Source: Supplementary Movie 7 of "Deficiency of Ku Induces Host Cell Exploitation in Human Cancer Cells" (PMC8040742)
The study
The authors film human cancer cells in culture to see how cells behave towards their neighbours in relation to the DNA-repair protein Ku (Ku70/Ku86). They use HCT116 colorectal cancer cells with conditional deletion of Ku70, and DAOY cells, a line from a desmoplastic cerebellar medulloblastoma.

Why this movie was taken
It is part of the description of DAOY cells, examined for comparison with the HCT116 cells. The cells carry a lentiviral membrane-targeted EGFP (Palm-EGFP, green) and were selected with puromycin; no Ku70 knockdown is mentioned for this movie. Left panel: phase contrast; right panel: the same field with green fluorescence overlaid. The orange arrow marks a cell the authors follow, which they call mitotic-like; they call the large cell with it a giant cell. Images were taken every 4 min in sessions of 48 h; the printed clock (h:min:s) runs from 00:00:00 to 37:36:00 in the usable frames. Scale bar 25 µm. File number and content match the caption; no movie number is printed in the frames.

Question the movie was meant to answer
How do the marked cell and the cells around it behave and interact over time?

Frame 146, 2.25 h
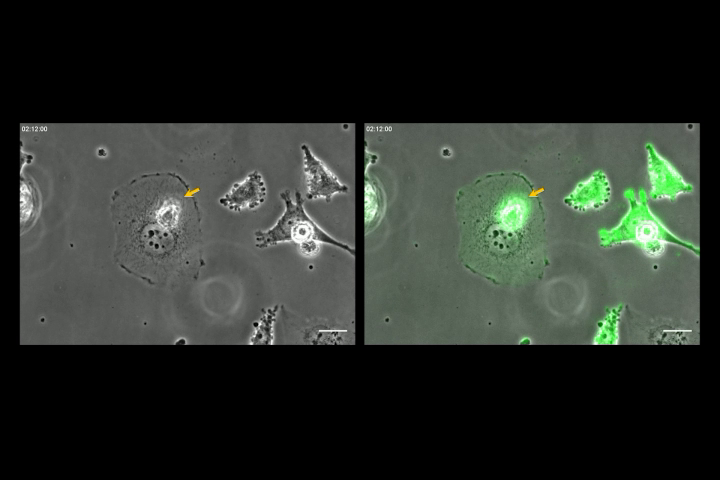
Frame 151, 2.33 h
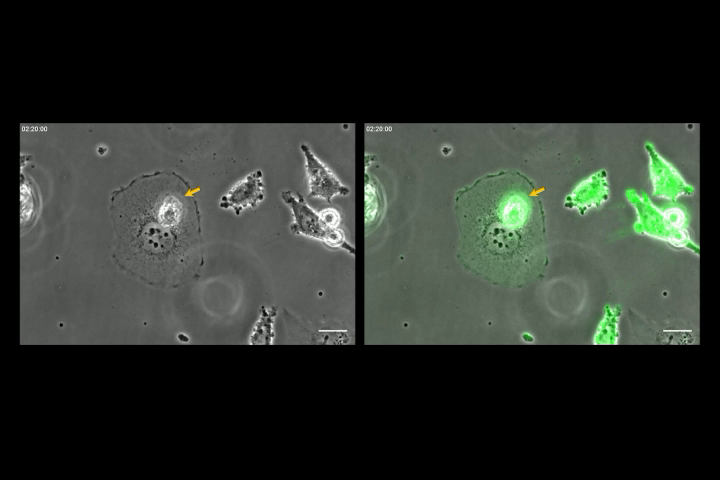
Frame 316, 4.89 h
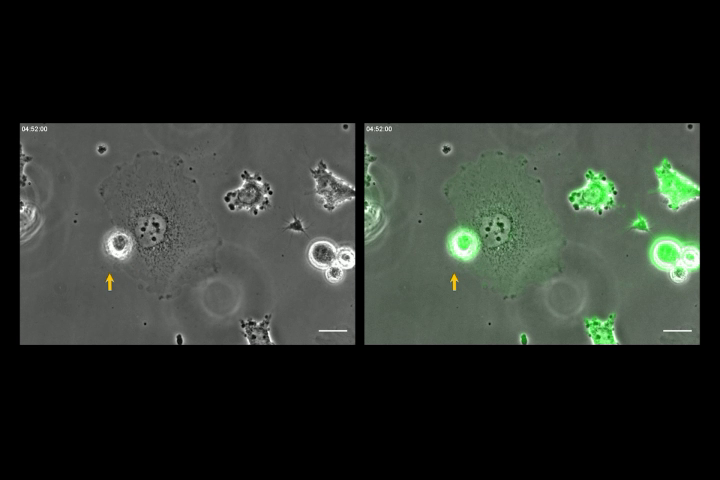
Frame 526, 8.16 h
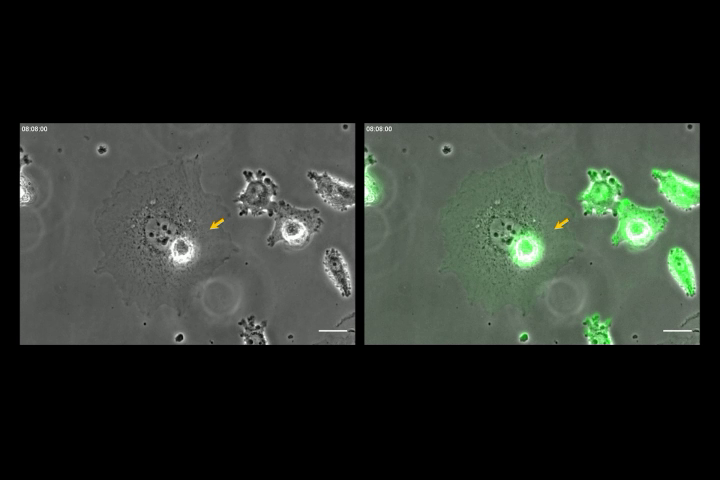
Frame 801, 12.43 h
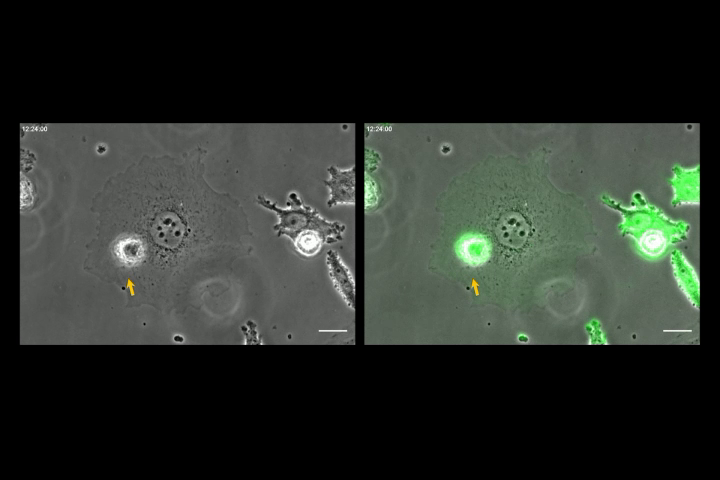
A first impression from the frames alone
The giant cell's nucleus turns the same way as the orbiting cell, even when the two are far apart. Seen: the nucleolar pattern turns clockwise as a unit by about two turns between about 2 and 23 h, often at tens of degrees per hour. It does so both with the body overlapping the nucleus and with the body 40-50 µm from the nuclear centre. It slows late, around the time the body leaves its orbit. Known: nuclear rotation occurs in other cells and can be driven by dynein or actin flow. Inference: a cell-wide cytoskeletal swirl could drive both the nucleus and the passenger. The late slowing leaves room for a contribution from the rider.

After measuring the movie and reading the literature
Giant cell's nucleus turns with its orbiting passenger
In one giant cancer cell, the nucleus and the material around it turned the same way as a small round cell circling on it for about 20 hours, which fits a swirl of the whole host cell carrying both, although the passenger may also have pushed the nucleus, especially at the start.

This rests on one giant cell with one rider, and the cause is untested: no cytoskeleton was labelled, no depth recorded, and no matched rider-free cell filmed.

A bright round DAOY cell circles on a large flat giant cell until that cell collapses at about 26 h. The authors report the circling and six turns. The first reader saw that the host nucleus turns too, and that is real. The nucleoli can be tracked as one rigid pattern. From 2.25 to 22.5 h the nucleus turned 808° clockwise and the rider 2124°; texture far outside the cell stayed still.

One phase was missed. In the first 1.4 h both turned anticlockwise, then reversed within a frame or two of each other, while touching.

Is the rider turning the nucleus, or is the host turning both? Three measurements favour the host after 2.3 h. The nucleus averages 37°/h with the rider more than 45 µm away. Granules around the nucleus turn clockwise in five of five time windows. Granules opposite the rider move as fast as those beside it. Their exact speed is uncertain, 18-31 or 32-58°/h depending on how static background is removed.

Four measurements favour some rider influence. During the early anticlockwise turn the granules showed no measurable rotation, so a whole-cell swirl is not supported then. Nuclear speed rises from 30 to 46°/h between the slowest and fastest quarter of rider speeds. In 11-22.5 h the two speeds correlate at 0.5-0.6 with the rider perhaps 5-20 min ahead, although in 2.5-9 h the correlation is negative. Both also slow together at 22.5-23.5 h; when the rider then speeds up, the nucleus does not follow. Contact with the rider early and a host swirl later would fit everything, but that reading was made after seeing the data.

The nearest known result is the isolated Caco-2 cell. Its nucleus and cytoplasm rotate clockwise at about 50°/h, beads on its upper surface rotate too, and debris on two drug-treated cells circles over twice as fast as nuclei. A docked round cell behaving like a large bead fits the rider's 2.6-fold lead. What is left as new is a living passenger, and the joint reversal, which Caco-2 never showed.

Other movies do not settle it. A rider-free multinucleated DAOY cell in Movie 8 turned about 54° irregularly; the elongated giant nucleus in Movie 9 barely turned in 3.7 h. All Supplementary Figure 5 panels were opened; none marks or plots the rotation.

I rate this a new case of a known kind: rotation confirmed, host swirl as main driver about 65% likely.

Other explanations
1. Rider crawls actively and drags or torques the nucleus, alone or added to the swirl: about 25% as the main cause; as a contribution it is not excluded. For: joint reversal at 1.4 h during contact without granule rotation; correlation 0.5-0.6 in 11-22.5 h; nuclear speed rises over rider-speed quartiles; joint slowing at 22.5-23.5 h. Against: 37°/h with the rider >45 µm away; no granule wake beside the rider; negative correlation in 2.5-9 h; no nuclear recovery at 24-24.5 h.
2. Independent nuclear rotation and self-powered orbit with the same sense: about 8%. For: early lack of positive correlation, granules slower than the rider. Against: simultaneous reversal and later correlation.
3. Artefact: about 2%. Far annulus static, same nucleoli after derotation, overlay masked.
A mixed case (rider-nucleus contact early, host swirl later) fits all measurements and was formed after seeing them.

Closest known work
PMC12387757 (opened): isolated Caco-2 cells, clockwise nuclear rotation about 50°/h with cytoplasm, dorsal beads and debris circulating; dorsal actomyosin ring. Same: sense, speed, cytoplasmic co-rotation, faster surface cargo. Left as new: a live docked cell as the cargo, in DAOY, and a joint early reversal.
PMC8040742 (source, opened): rider orbit only.
Not opened, abstract openings only: PMC6432717 (chiral actin swirling in confined fibroblasts), PMC6237597 (nuclear rotation in Caco-2 monolayers), PMC7563411 (entosis review).

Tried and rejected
Drift, camera rotation, splices (rejected). Nuclear speed falling with rider distance (not seen). Granule wake beside the rider (not seen). Constant rider-to-nucleus speed ratio (rejected). Whole-cell swirl during the first 2.3 h (not supported). Rider causation from the lag (suggestive only). Granule speed as an exact number (depends on background filter; the 1 h filter may push the peak away from zero, the 3 h filter towards it). Second rounded body on a neighbour (host nucleus hidden). Movies 3 and 6: contact sheets only.

